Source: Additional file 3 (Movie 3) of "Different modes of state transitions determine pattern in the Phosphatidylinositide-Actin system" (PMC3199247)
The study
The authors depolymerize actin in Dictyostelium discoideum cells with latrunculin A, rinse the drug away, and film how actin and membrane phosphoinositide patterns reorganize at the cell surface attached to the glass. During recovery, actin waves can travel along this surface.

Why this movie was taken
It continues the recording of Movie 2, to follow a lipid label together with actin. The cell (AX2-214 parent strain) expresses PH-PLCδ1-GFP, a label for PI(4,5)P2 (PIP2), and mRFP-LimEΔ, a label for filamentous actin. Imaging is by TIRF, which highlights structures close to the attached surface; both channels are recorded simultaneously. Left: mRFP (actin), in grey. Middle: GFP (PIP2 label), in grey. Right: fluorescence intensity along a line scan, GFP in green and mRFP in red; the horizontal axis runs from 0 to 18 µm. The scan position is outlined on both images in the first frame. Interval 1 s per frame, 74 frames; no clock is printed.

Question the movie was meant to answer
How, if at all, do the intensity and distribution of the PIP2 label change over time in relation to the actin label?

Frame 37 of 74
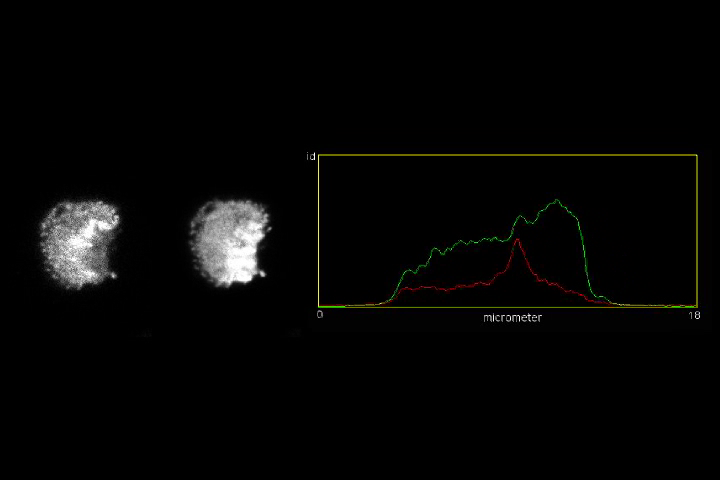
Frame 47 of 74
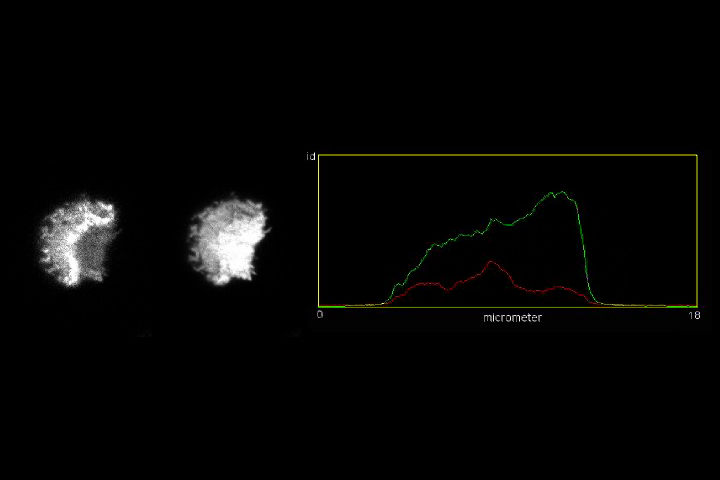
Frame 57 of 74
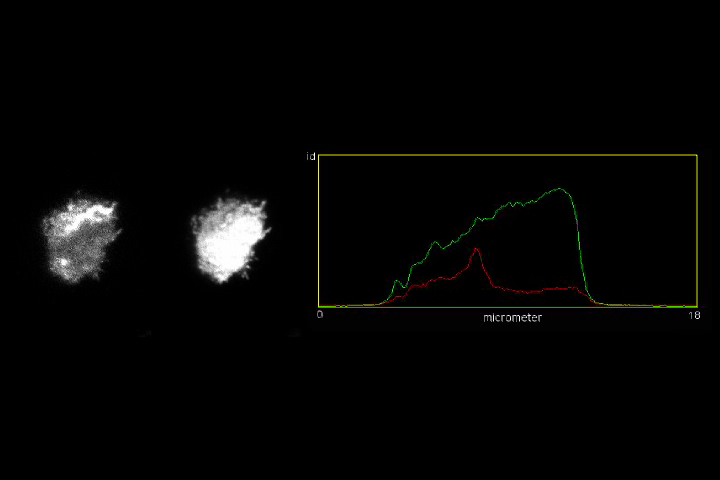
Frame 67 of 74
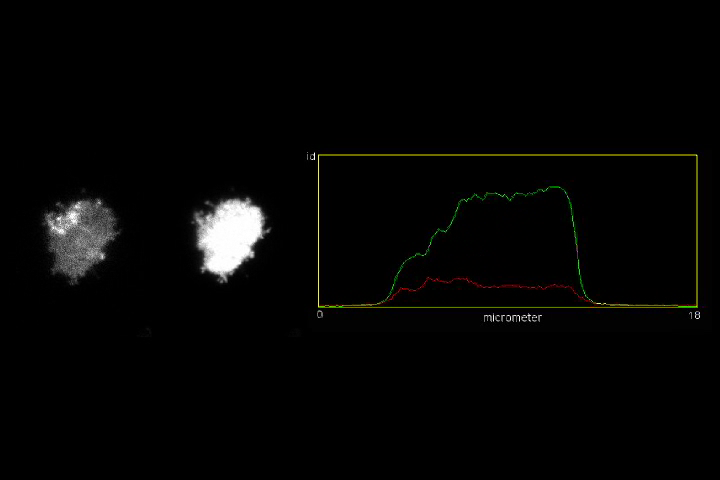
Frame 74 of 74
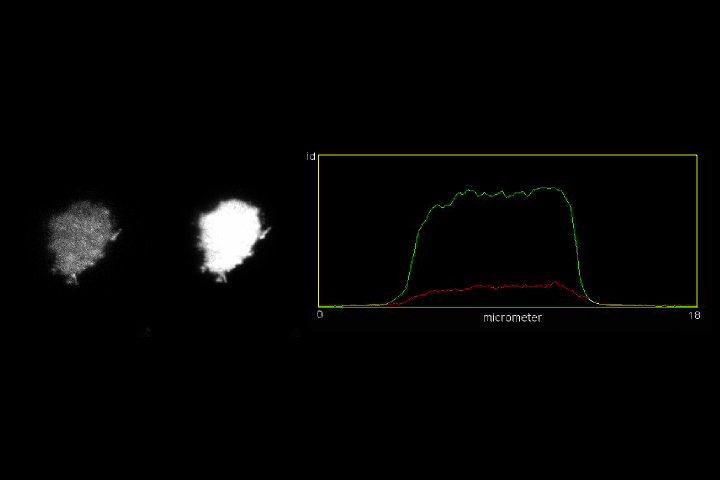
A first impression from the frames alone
Territory ahead of the wave collapses in place while the local actin segment stands still. Seen: at frames 47-48 the lower actin band borders inner territory a few micrometres wide. By frames 53-57 the band has shrunk almost in place to one or two spots. The membrane on its far side has meanwhile lost its higher actin and become PIP2-bright, so the actin remnant is an island with converted membrane around it. Inference: the conversion did not need an actin front to sweep across. The lipid/cortex state may have passed through the break and around the band, entered from the far margin, or switched in bulk. Actin would then be a follower or optional part of the border rather than its motor. Known background: actin waves normally mark the border of PIP3-rich territory. A territory converting around a stalled wave remnant is a different behaviour.

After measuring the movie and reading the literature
A broken actin wave fades behind a lipid change
In one retreating actin wave on the underside of an amoeba, the lipid label PIP2 advanced through a break in the wave and the last strip of actin there faded within a few seconds, while the piece of wave below the break kept creeping and did not stand still.

Untested first: there is no PIP3, PTEN or uniform membrane label here, PIP2 saturates, and there is one break event in one cell. Cause cannot be settled.

In this movie PIP2-bright, actin-poor external membrane expands leftward and the actin-rich inner territory shrinks. The first reader thought the territory beyond the lower actin segment collapsed in frames 48-57 while that segment stood still as an island.

Part of this holds. The band breaks around frames 49-53 and the lower remnant shrinks from 673 pixels at frame 48 to none at frame 61. But its ridge retreats throughout, at 3-4 um/min early and 5-9 later. It was not an island until about frame 58: membrane to its west and south kept intermediate PIP2, so it lay on the lipid border.

At the break itself (rows 44-58) actin loss changes pace. To the right it sweeps at about 9 um/min; in the last 2 um it happens within about 4 s, an apparent 34 um/min, in 8 of 8 adjoining rows. PIP2 reaches half-rise there at frames 46-50 and actin half-fall at frames 49-53; the PIP2 border pulls ahead of the ridge. Along the far strip PIP2 rises first beside the gap and 6-8 s later below. This favours passage through the gap over entry from the far margin.

Several measurements weaken that. In rows 62-72 the same low slope is produced by the remnant falling last in the middle, so I withdraw the wider test. The upper band's outer micrometre also fades within a few seconds, so the fast ending may belong to margins in general. The ridge at rows 52-64 may be accelerating. PIP2 also leads actin in the unbroken upper band, actin leads in some right-hand columns, and PIP2 itself shows no clear change of pace.

My reading, about 55%, is that the back state passes through the break and actin disassembles behind it; an ordinary retreat that speeds up near the edge is the main rival, about 25%. No other opened movie repeats it with PIP2 (0 of 3). Movie 4 has one related event, a detached disc losing actin as PTEN appears. In PTEN-null Movie 5 fragments fade too, so PTEN is not needed for every loss.

The source paper reports PIP2 increase behind retracting waves and PTEN entry through a gap. Lipid and signalling dynamics without actin are established. What remains new is the timing around one break. A 2012 paper from the group could not be opened.

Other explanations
1. Ordinary retreat with a faster final sweep near the cell edge (about 25%). FOR: the lower ridge keeps moving; the ridge at rows 52-64 runs 12-19 um/min at f47-53; the upper band's outer ~1 um also goes quickly. AGAINST: at rows 44-52 the ridge hardly moves while it fades; no crest is seen crossing the strip in kymographs.

2. Actin shutdown not driven by PIP2 (about 10%). FOR: the paper notes PTEN-independent actin decline; fragments fade in PTEN-null Movie 5. AGAINST: PIP2 rises earlier at the break, starting next to the gap.

3. Entry from the far margin (about 5%). FOR: x=32 in lower rows changes before x36-44. AGAINST: that column is on the retracting edge; the west ring turns PIP2-bright last.

4. Contact or focus change (about 3%). FOR: left footprint retracts; no membrane marker. AGAINST: actin and PIP2 move oppositely at fixed interior pixels.

5. Saturation, bleaching, splicing (about 2%). Saturation does limit PIP2 timing; no duplicate frames and stable external actin speak against the rest.

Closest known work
Nearest: PMC3199247 (source; opened). Same cell and labels; PTEN enters through a gap in the actin ring; fragments are extinguished in PTEN-null cells. Left as new: only the timing of PIP2 and actin around one break.

Others opened (passages):
- PMC2851664: actin waves sit at borders of PIP3-rich areas and need PIP3 synthesis; no break timing in the passages read.
- PMC6413885: signalling patches persist in latrunculin; actin as follower is already established; differs in not treating a broken retracting wave.
- PMC12380181 (review): mutually inhibitory front and back states; signalling and actin waves collapse together with set delays.
- PMC2907310: actin waves as trigger waves in a bistable cortex.
- PMC11079865: PIP3 waves organise without F-actin.

Not available: PMC3446687 (same group, 2012, PIP3 waves and PTEN dynamics), the likeliest closer match.

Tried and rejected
- Stationary band: rejected by ridge tracking.
- Fully converted island at f53-57: rejected by sector rings.
- Far-margin entry: seen only in edge-contaminated columns.
- My own 15-row synchrony test (p=6e-5): withdrawn. Rows are not independent, and in rows 62-72 the low slope comes from the remnant falling last in the middle.
- Upper band as a clean swept control: withdrawn in part.
- PIP2 edge fit at rows 70-76 after f53: tracker failed.
- Fixed-threshold timing map: replaced by locally normalised times.
- Movie 4 disc values use a fixed circle; not used after frame 28.

